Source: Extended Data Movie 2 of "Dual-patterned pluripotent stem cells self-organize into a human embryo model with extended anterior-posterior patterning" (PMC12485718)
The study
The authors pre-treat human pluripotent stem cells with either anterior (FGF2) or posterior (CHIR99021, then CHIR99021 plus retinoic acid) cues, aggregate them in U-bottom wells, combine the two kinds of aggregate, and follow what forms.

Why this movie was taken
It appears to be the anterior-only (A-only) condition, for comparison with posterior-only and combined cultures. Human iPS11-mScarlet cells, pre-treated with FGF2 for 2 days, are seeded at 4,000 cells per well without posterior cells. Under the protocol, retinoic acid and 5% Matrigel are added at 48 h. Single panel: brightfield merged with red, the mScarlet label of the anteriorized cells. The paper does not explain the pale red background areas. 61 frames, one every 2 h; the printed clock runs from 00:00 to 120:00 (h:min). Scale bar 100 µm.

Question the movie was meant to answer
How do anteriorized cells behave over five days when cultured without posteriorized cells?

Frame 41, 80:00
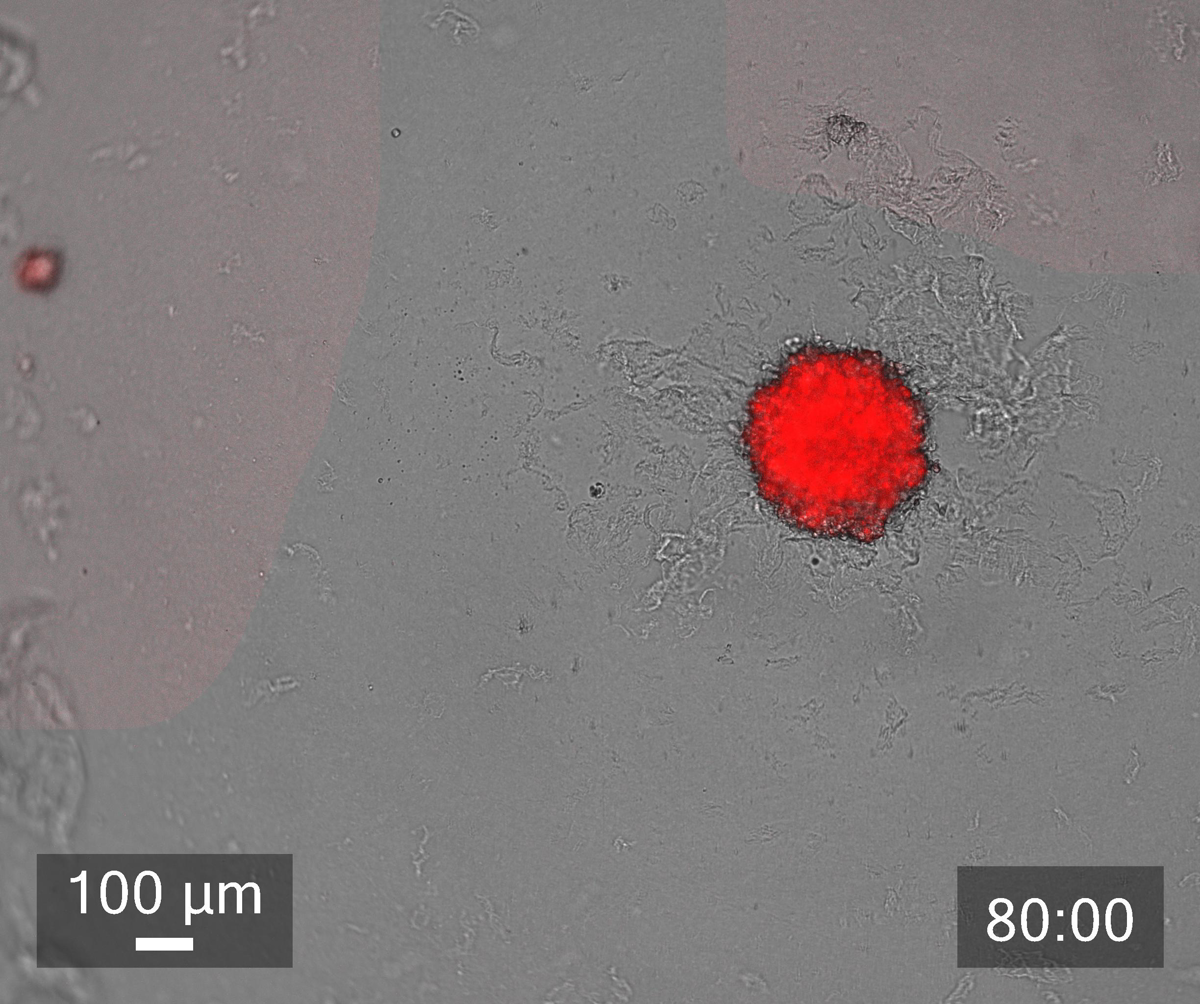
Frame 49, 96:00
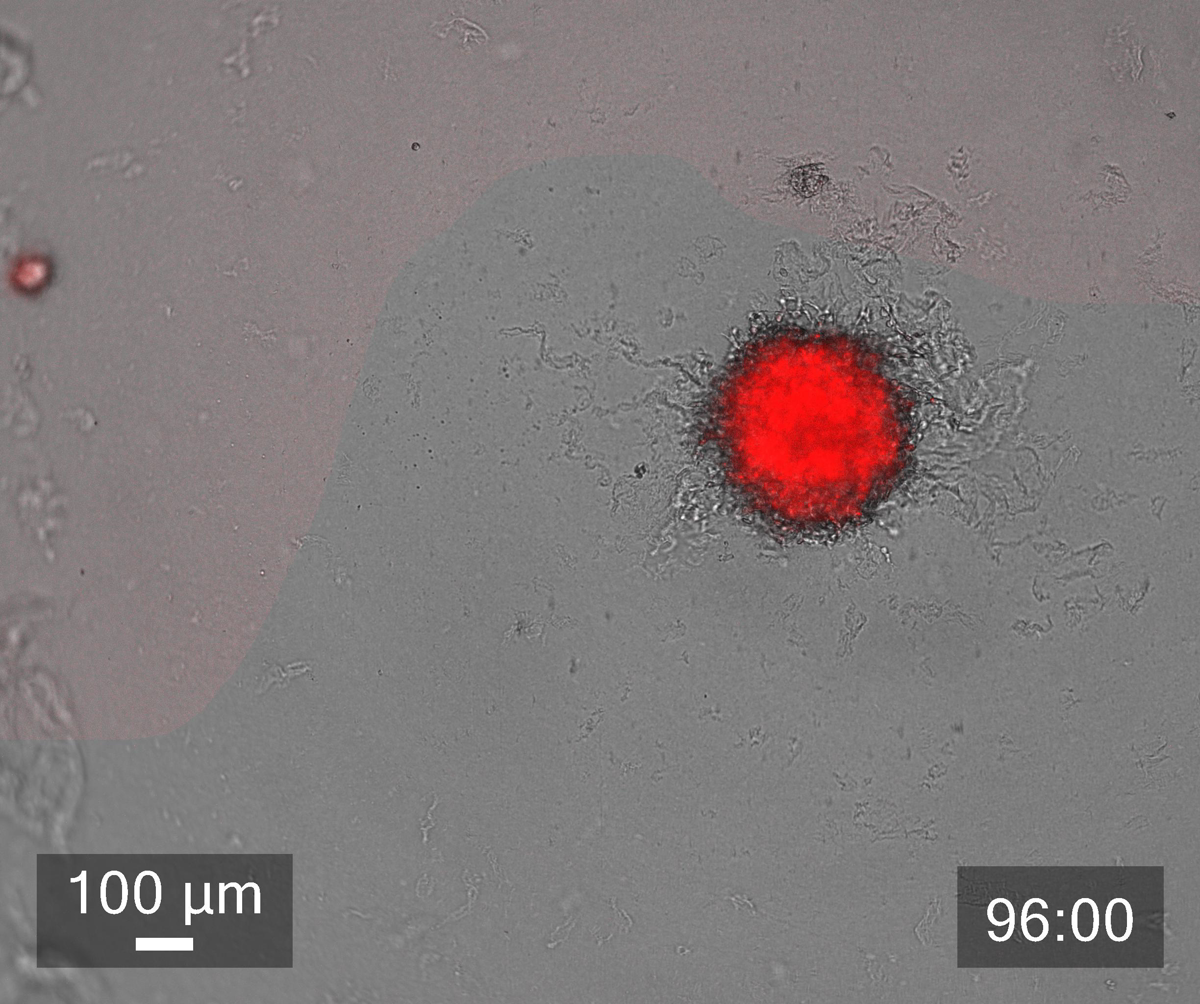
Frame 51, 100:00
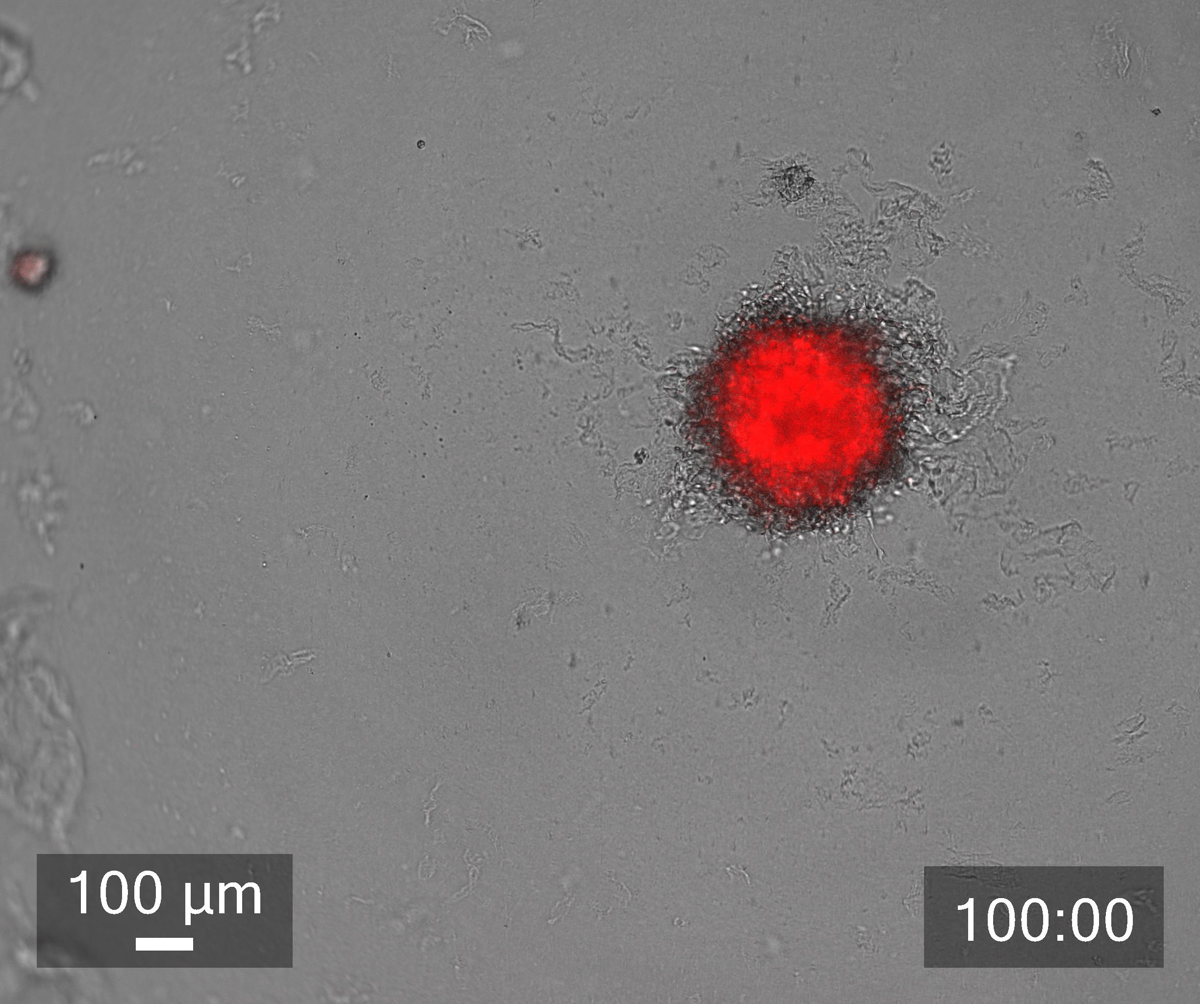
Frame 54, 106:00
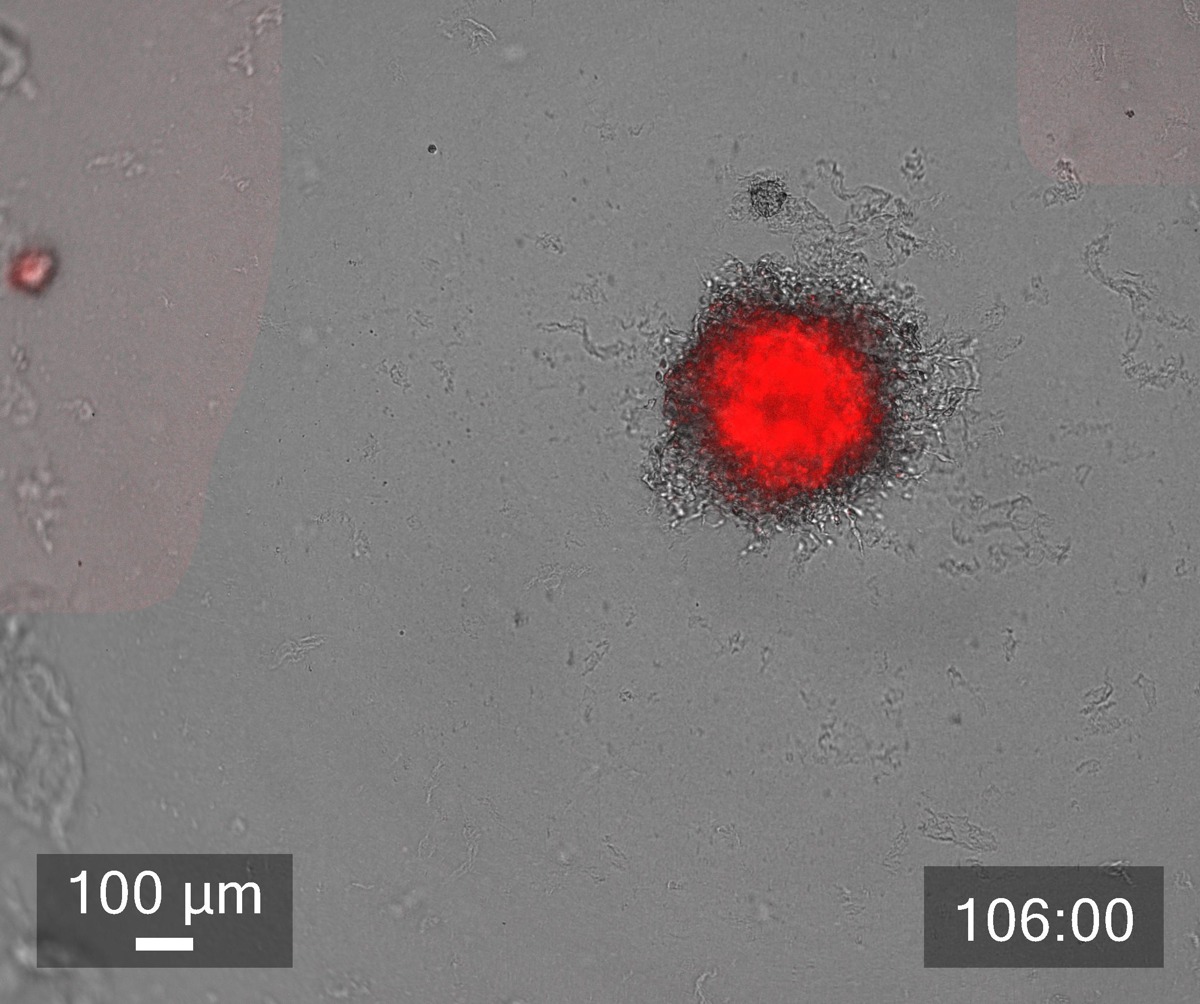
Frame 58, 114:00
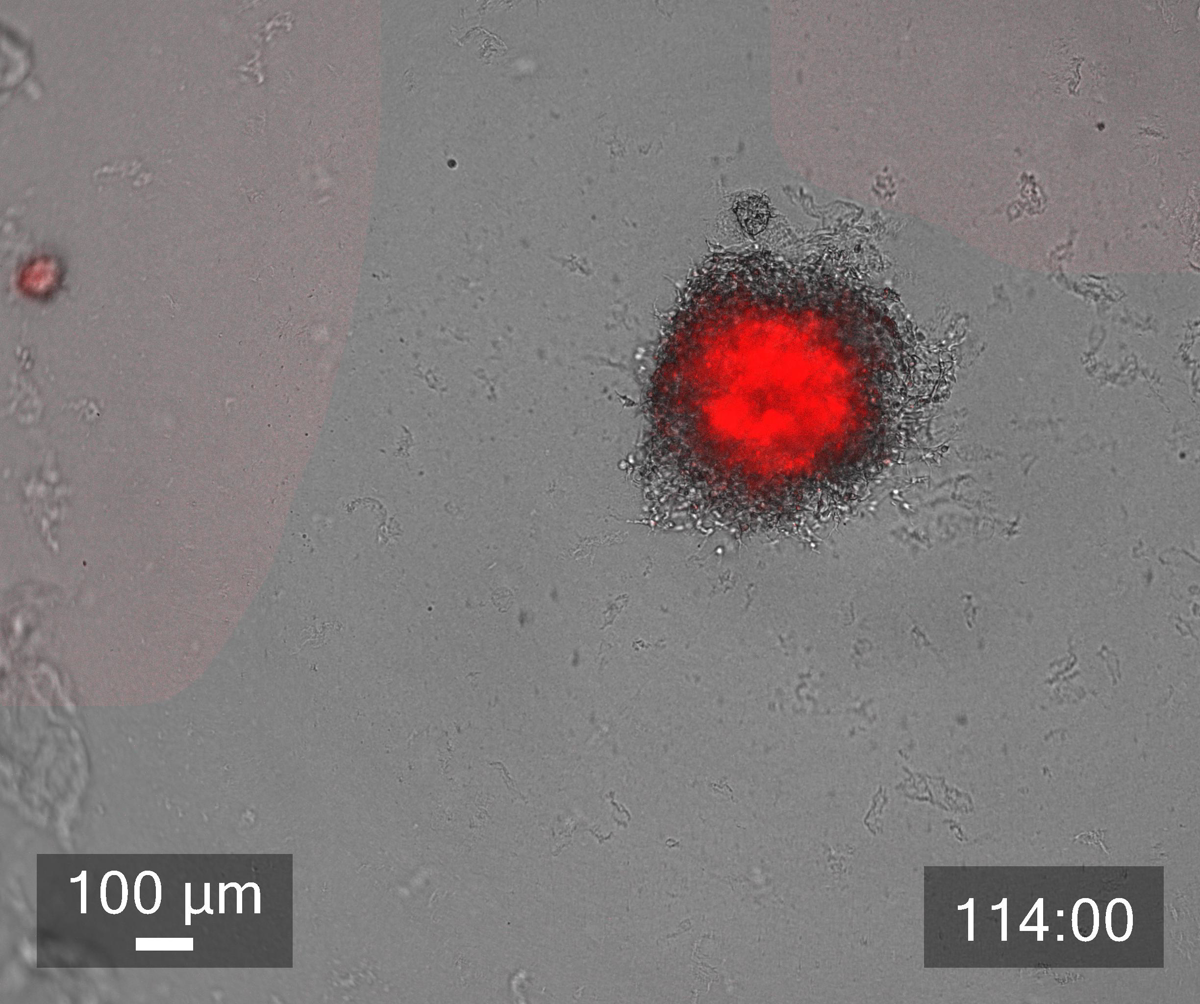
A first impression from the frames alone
The expanding rim is mScarlet-poor although every seeded cell should carry the label. Seen: the rim becomes a broad, dense, cell-textured zone, but most of it is only dimly labelled and the outermost strands show almost no mScarlet. Labelled specks and the dim inner zone increase from 96:00 to 120:00, while the brightest core shrinks slightly and turns patchy. Inference: thin layers of cells and thin processes may simply look dim beside the thick core under a fixed display range. Alternatives are transgene silencing in a differentiating subset, expansion of low-expressing cells, or a rim made largely of matrix and dead material. Since mScarlet is the lineage label in the mixed cultures, fate-linked dimming would affect how those cultures are read.

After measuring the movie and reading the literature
Dim outer rim is mostly thin, thresholded label
In one movie, the cells that spread out from a red-labelled stem-cell ball look almost colourless, but freshly seeded cells of the same stock look just as colourless under the same coarse display, so the movie does not show that spreading cells switch their label off.

Label per cell in the rim could not be measured: there is no confocal section, nuclear stain or anti-RFP stain of an A-only aggregate. What follows concerns one aggregate in one movie.

From about 80 h the ball of mScarlet-labelled anteriorized cells sends out a skirt of cell-sized bodies and branched processes. The reader's picture is right: the dark outline grows from 175 to 254 µm radius, the bright core shrinks from 140 to 128 µm, and the rim's median red falls from 40 to 16 grey levels. But the rim is graded, not unlabelled. At 120 h, bodies 40-70 µm from the core have a median of 2.15 background steps (n=46); only those beyond 100 µm are mostly colourless (90 of 105 below half a step). The inner rim reddens with time, 0.27 to 2.15 steps from 96 to 120 h. Before outgrowth there is no red beyond 40 µm, so this is not core glow.

The key control is the movie's first frame. Freshly seeded cells in a layer about one cell thick cross an edge of the background pattern. In the grey zone 71% of 543 cells read below half a step, median 0.22; in the pink zone 787 cells have a median of 0.93 after removing the step (picture). The late rim also lies in a grey zone, and its outermost bodies have median 0.20. Seeded cells of this stock therefore look equally colourless in this display. A thin layer of labelled cells is the simplest reading.

Four results point the other way. At equal brightfield darkness, red falls from 126 to 20 between 50 and 120 h. The brightest outermost bodies are dimmer than the brightest seeded cells (90th percentile 0.61 against 1.19), and total red rises only 5% from 80 to 120 h while dark area doubles, although 10-18% of core pixels clip. Comparing frames in steps also assumes a constant raw step, only roughly supported. Some true dimming in the outermost cells remains possible, and their identity is unknown.

The paper shows a dim rim in what looks like a second A-only aggregate (Fig. 1b) and a pale halo in ED Fig. 2b, without comment; its lineage claims rest on genotype. Reporter loss on differentiation is known for AAVS1 transgenes, and thin spreading from spheres for iPSC-derived neural crest.

Verdict: a real appearance, probably mainly thickness and display (about 0.65). What is left is a caution: absence of red here does not show absence of anterior-derived cells.

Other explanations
(a) Reporter silencing or down-regulation in the rim: about 0.17 as main cause, perhaps 0.35 as a contributor.
For: the four items against the best reading; sectors at matched darkness range 1.3-3.5 steps; AAVS1 reporters can be lost on differentiation (PMC7401084).
Against: outermost bodies match seeded grey-zone cells in median (0.20 v 0.22) and the inner rim reddens; mScarlet persists in the brain and tube of the one AP gastruloid shown (Fig. 4d), though that is not the spreading population. Untested: the passages I read do not give locus or promoter.

(b) Outgrowth of cells already low in mScarlet: about 0.08. Seeded brightness varies (pink zone 10th-90th percentile 0.07-2.04 steps, n=787), part of it brightfield saturation. The data do not separate this from (a).

(c) Matrix or dead material as the main rim: about 0.07. Cell-sized bodies and branched processes are visible, and Matrigel strands are separately visible from 50 h. No viability stain, so colourless outer bodies could partly be dead cells.

(d) Bleaching or focus drift: about 0.03. Core stays 22-23 steps from 80 to 120 h (clipped), and one red particle at the field edge does not fade.

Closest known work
Nearest: PMC12485718 (source, opened in passages and figures). Same: A-only aggregate with a visible dim rim, Fig. 1b. Left over: the rim profile and the finding that seeded cells also fall below the display floor, which is a caution about the display, not new biology.
PMC7401084 (opened in passages): AAVS1 reporters in human iPSCs, including a doxycycline-induced HOXA9-T2A-mScarlet, vary between clones and are lost in cardiac or mesodermal differentiation. Same: possible mechanism. Differs: other lines and lineages, no spheroid rim.
PMC5705211 (opened in passages): iPSC-derived neural crest cells spread from attached spheres as a monolayer, then scatter. Same: thin outgrowth. Differs: verified neural crest, no reporter question.
PMC9119453 (not opened; search snippet): widefield projection of 3D samples, a lead only.

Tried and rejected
- Red at matched brightfield darkness as a thickness correction: an apparent 6-fold fall, kept as counter-evidence but not decisive, since a sphere edge is dark by refraction.
- Core haze as the source of rim red: rejected beyond 40 µm, where the pre-outgrowth signal is 0.
- AP movie's red-free fringe as a repeat: rejected (unlabelled posterior cells; similar P-only fringe).
- Near-flat total red as absence of growth: not usable, because 10-18% of core pixels clip.
- Missing red in the outermost strands as zero label: rejected, given the step floor and blocky chroma compression.
- Red spots above 3 steps (12 to 71) as more bright cells: the zone also grew 7,740 to 35,720 px, so density is roughly constant.
- A check failed on import and a check on empty bins; both were rerun.

